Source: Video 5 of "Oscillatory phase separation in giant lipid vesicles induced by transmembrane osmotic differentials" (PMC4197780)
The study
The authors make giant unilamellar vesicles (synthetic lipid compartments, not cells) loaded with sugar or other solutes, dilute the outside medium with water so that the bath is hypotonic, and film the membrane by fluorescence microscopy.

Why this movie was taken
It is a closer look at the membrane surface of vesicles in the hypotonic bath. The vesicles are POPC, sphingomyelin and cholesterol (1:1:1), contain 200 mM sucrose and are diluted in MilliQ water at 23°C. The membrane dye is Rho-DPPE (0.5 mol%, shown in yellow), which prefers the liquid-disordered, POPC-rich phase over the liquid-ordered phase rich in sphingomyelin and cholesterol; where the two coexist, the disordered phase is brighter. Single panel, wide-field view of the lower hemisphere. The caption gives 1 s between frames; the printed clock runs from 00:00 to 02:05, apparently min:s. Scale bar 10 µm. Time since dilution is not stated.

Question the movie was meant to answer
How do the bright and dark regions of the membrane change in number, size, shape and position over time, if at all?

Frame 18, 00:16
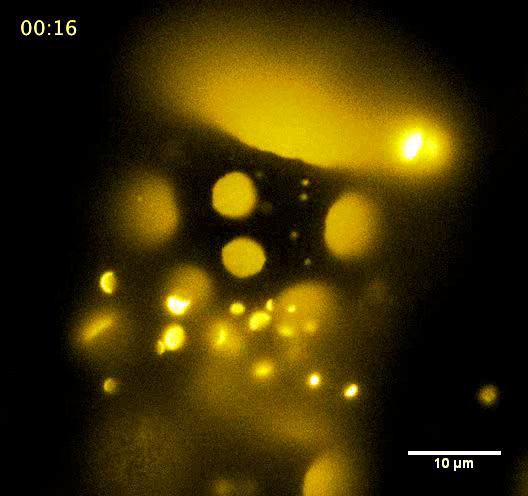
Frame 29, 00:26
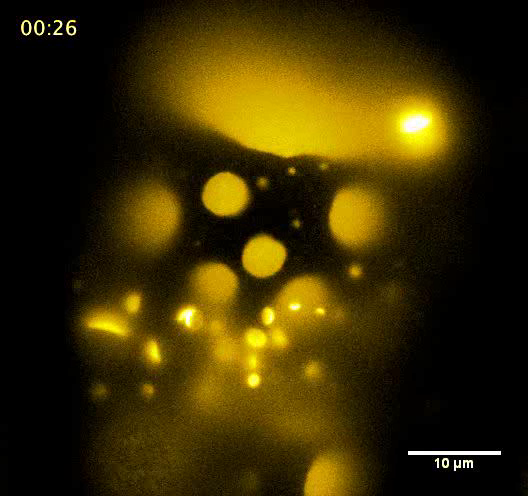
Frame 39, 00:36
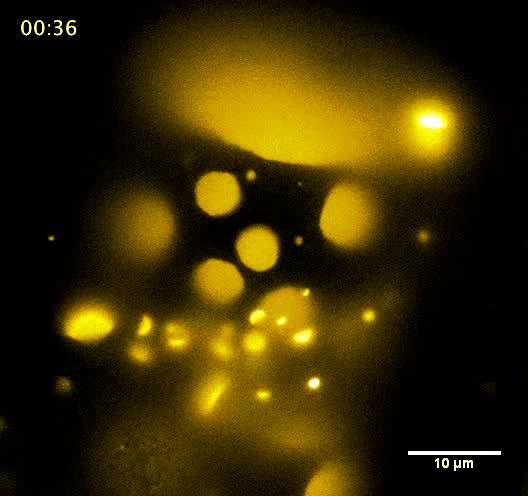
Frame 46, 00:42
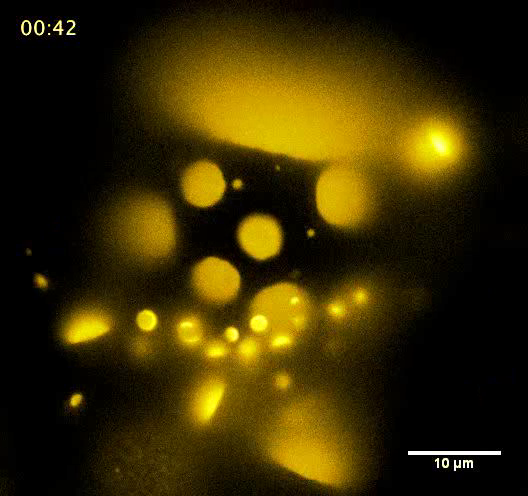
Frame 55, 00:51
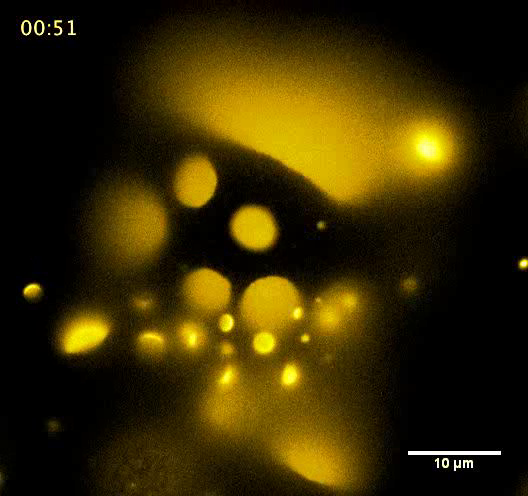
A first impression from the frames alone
A satellite speck keeps a near-constant distance from a drifting domain for about 18 s, then is absorbed. Frames: in every sampled frame from 00:24 to 00:42 (27, 29, 31, 34, 38, 39, 42, 46), a roughly 1 µm speck lies beside the upper central domain. By eye, its centre-to-centre distance stays about 3.7–4.4 µm (edge gap roughly 1–1.5 µm), while the domain itself drifts by a few microns. The speck's bearing also changes little. It then touches and is gone by 00:46. Established: domains diffuse in a fluid membrane, and a smaller one should move faster than a 5 µm one, so a free speck would be expected to wander by microns over this time. Inference: the speck may be held by shared local flow, by hydrodynamic coupling, or by an interaction with a shallow preferred distance, such as membrane deformation around a bulged domain. The notes record only the final absorption. One pair could also stay together by chance, and identity between sampled frames needs confirming.

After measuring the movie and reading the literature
Small membrane domain drifts beside a larger one
A roughly one-micron bright patch stays about 4 µm from the centre of a larger drifting patch for about 20 s and then vanishes into it, but this is one pair, other pairs in the movie keep their spacing as well or better, and there is no sign of a preferred distance.

Tests against the claim come first: allowing for measurement noise, free diffusion is not rejected; co-motion does not survive correction for six pairs; and pooled spacings show no preferred distance. Repetition in other vesicles could not be tested.

In this synthetic vesicle, bright liquid-disordered domains float in a dark ordered membrane and grow by merging. The first reader noticed a speck about 1 µm wide that seemed to keep its distance from a 5 µm domain before being absorbed.

The event is real, once, in one vesicle. From frame 27 to 49 the speck lies beside the domain. Over frames 27-46 the separation is 4.24±0.38 µm, range 3.53-5.14, while both drift 3.3 µm left. The reader's sampled frames happen to miss the larger excursions. The speck is gone at frame 50, clock 00:46, and the domain gains 1.2 µm² against 0.4 for a control domain, consistent with coalescence. Before frame 26 it was two dim, probably defocused blobs.

Is the distance held? The p-value against free diffusion is 0.04 with raw one-step variance, 0.13-0.33 with less noise-sensitive variance, and 0.01-0.06 in a longer window. Such steadiness is common here: this pair ranks 2nd of 11 windows of 20 frames and 3rd of 24 of 15 frames, in overlapping windows, and the two large domains, 7.6 µm apart, keep a steadier spacing (s.d. 0.31).

Do they move together? The drift-corrected step correlation is 0.28, p=0.045, the only one of six pairs below 0.05; corrected, p is 0.27. The raw correlation reaches 0.72 at eight frames, but two other pairs reach 0.57 and -0.66. Relative MSD well below the separate MSDs favours some shared movement. Flow or hydrodynamic coupling as the cause is untested.

A preferred distance is disfavoured. Density of 260 detections relative to available membrane rises from 0.30 near the rim to about 1.5 beyond 2.8 µm, with no peak at this pair's gap. The near-rim deficit could be repulsion, absorption or missed detection. Opened literature places bulging-driven repulsion in under-inflated vesicles.

In 0 of 4 other movies was a comparable pair resolved, by eye.

The source paper uses this movie for collision and coalescence; passages read and Figure 4 say nothing of spacing. Its other figures were not opened, and two likely relevant papers could not be.

Conclusion: a correctly seen pair, most likely ordinary neighbour motion followed by merging.

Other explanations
1) A definite hydrodynamic or local-flow coupling of this pair (a sub-case of the best explanation): about 35% likely; it is not established. For: uncorrected p=0.045, relative MSD well below the separate MSDs, longer-window p=0.013-0.055. Against: p=0.27 after correction for six pairs; noise-corrected p=0.28-0.33; post-hoc choice of pair.

2) Preferred separation from membrane deformation around bulged domains: about 5%. For: relative MSD nearly flat over lags 2-5 (0.59-0.75 µm²); lag-1 relative steps anticorrelated (-0.42, -0.21), which noise or shape jitter also gives; a second pair at 4.0 µm. Against: 260 detections in 133 frames, normalised to available dark area, rise steadily with gap (0.30 at 0.8-1.2 µm, 0.62, 0.91, 1.01, 1.21, 1.53 at 2.8-3.2, then 1.46-1.78) with no peak at 1-2.5 µm. The near-rim deficit could be repulsion, but coalescence and missed detections near a bright rim also predict it. Detections in successive frames are not independent.

3) Object in another layer or a free vesicle: about 5%. For: broad (sigma about 0.42 µm versus 0.25-0.37 for another speck) and dim until about frame 32, probably out of focus. Against: brightens towards domain level by frame 40, and its disappearance coincides with the area gain.

4) Stage drift or imaging artefact: under 2%; other objects do not share the movement.

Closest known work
NEAREST OPENED: PMC4197780 (source; passages; Figure 4): same movie, reports collision and coalescence; no pair tracking in the passages read. Left as new: only the measured spacing of one pair.

PMC6023006 (Block 2018 review; passages opened): Brownian motion of lipid domains in free membranes, including domain tracking in GUVs, and a hydrodynamic length set by membrane and water viscosity. Same: domain diffusion in vesicles. Differs: pair co-motion is not treated in the passages read.

PMC11358708 (PNAS Nexus 2024; passages opened): says line tension can bulge fluid domains and give repulsion in sufficiently under-inflated vesicles, and that solid plate pairs can rest at fixed separation with submicron fluctuations. Same: steady separation as an idea. Differs: solid plates or slack vesicles, versus fluid domains in a hypotonic bath that finally merge.

NOT OPENED: PMC2712058 (Semrau 2009) and PMC2726347 (Ursell 2009), known from the reference list; attempts failed. PMC5449032, abstract only: theory for correlated motion of two particles in a supported membrane. Absence from print is therefore not shown.

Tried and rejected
Gaussian fits to the dim blob at f17-25 and beside the domain at f48-49 failed or gave absurd values, so detected peaks were used there. Backward tracking of the dim companion jumped to a brighter speck at frame 13 and earlier, so separations before frame 14 are not used. Absorption of a third speck at f38-39 was not supported by photometry. A preferred distance was tested with the pooled gap distribution and not found. Co-motion was tested on six pairs; one passed before correction, none after. The first script failed on an import. Automatic track 7 switches objects at its early and last frames; its middle part (f26-37) matches the manual track. Only automatic track 14 was checked by picture. An earlier version of this report called the disappearance slightly later than the reader stated; frame 50 is clock 00:46, so the reader was right.

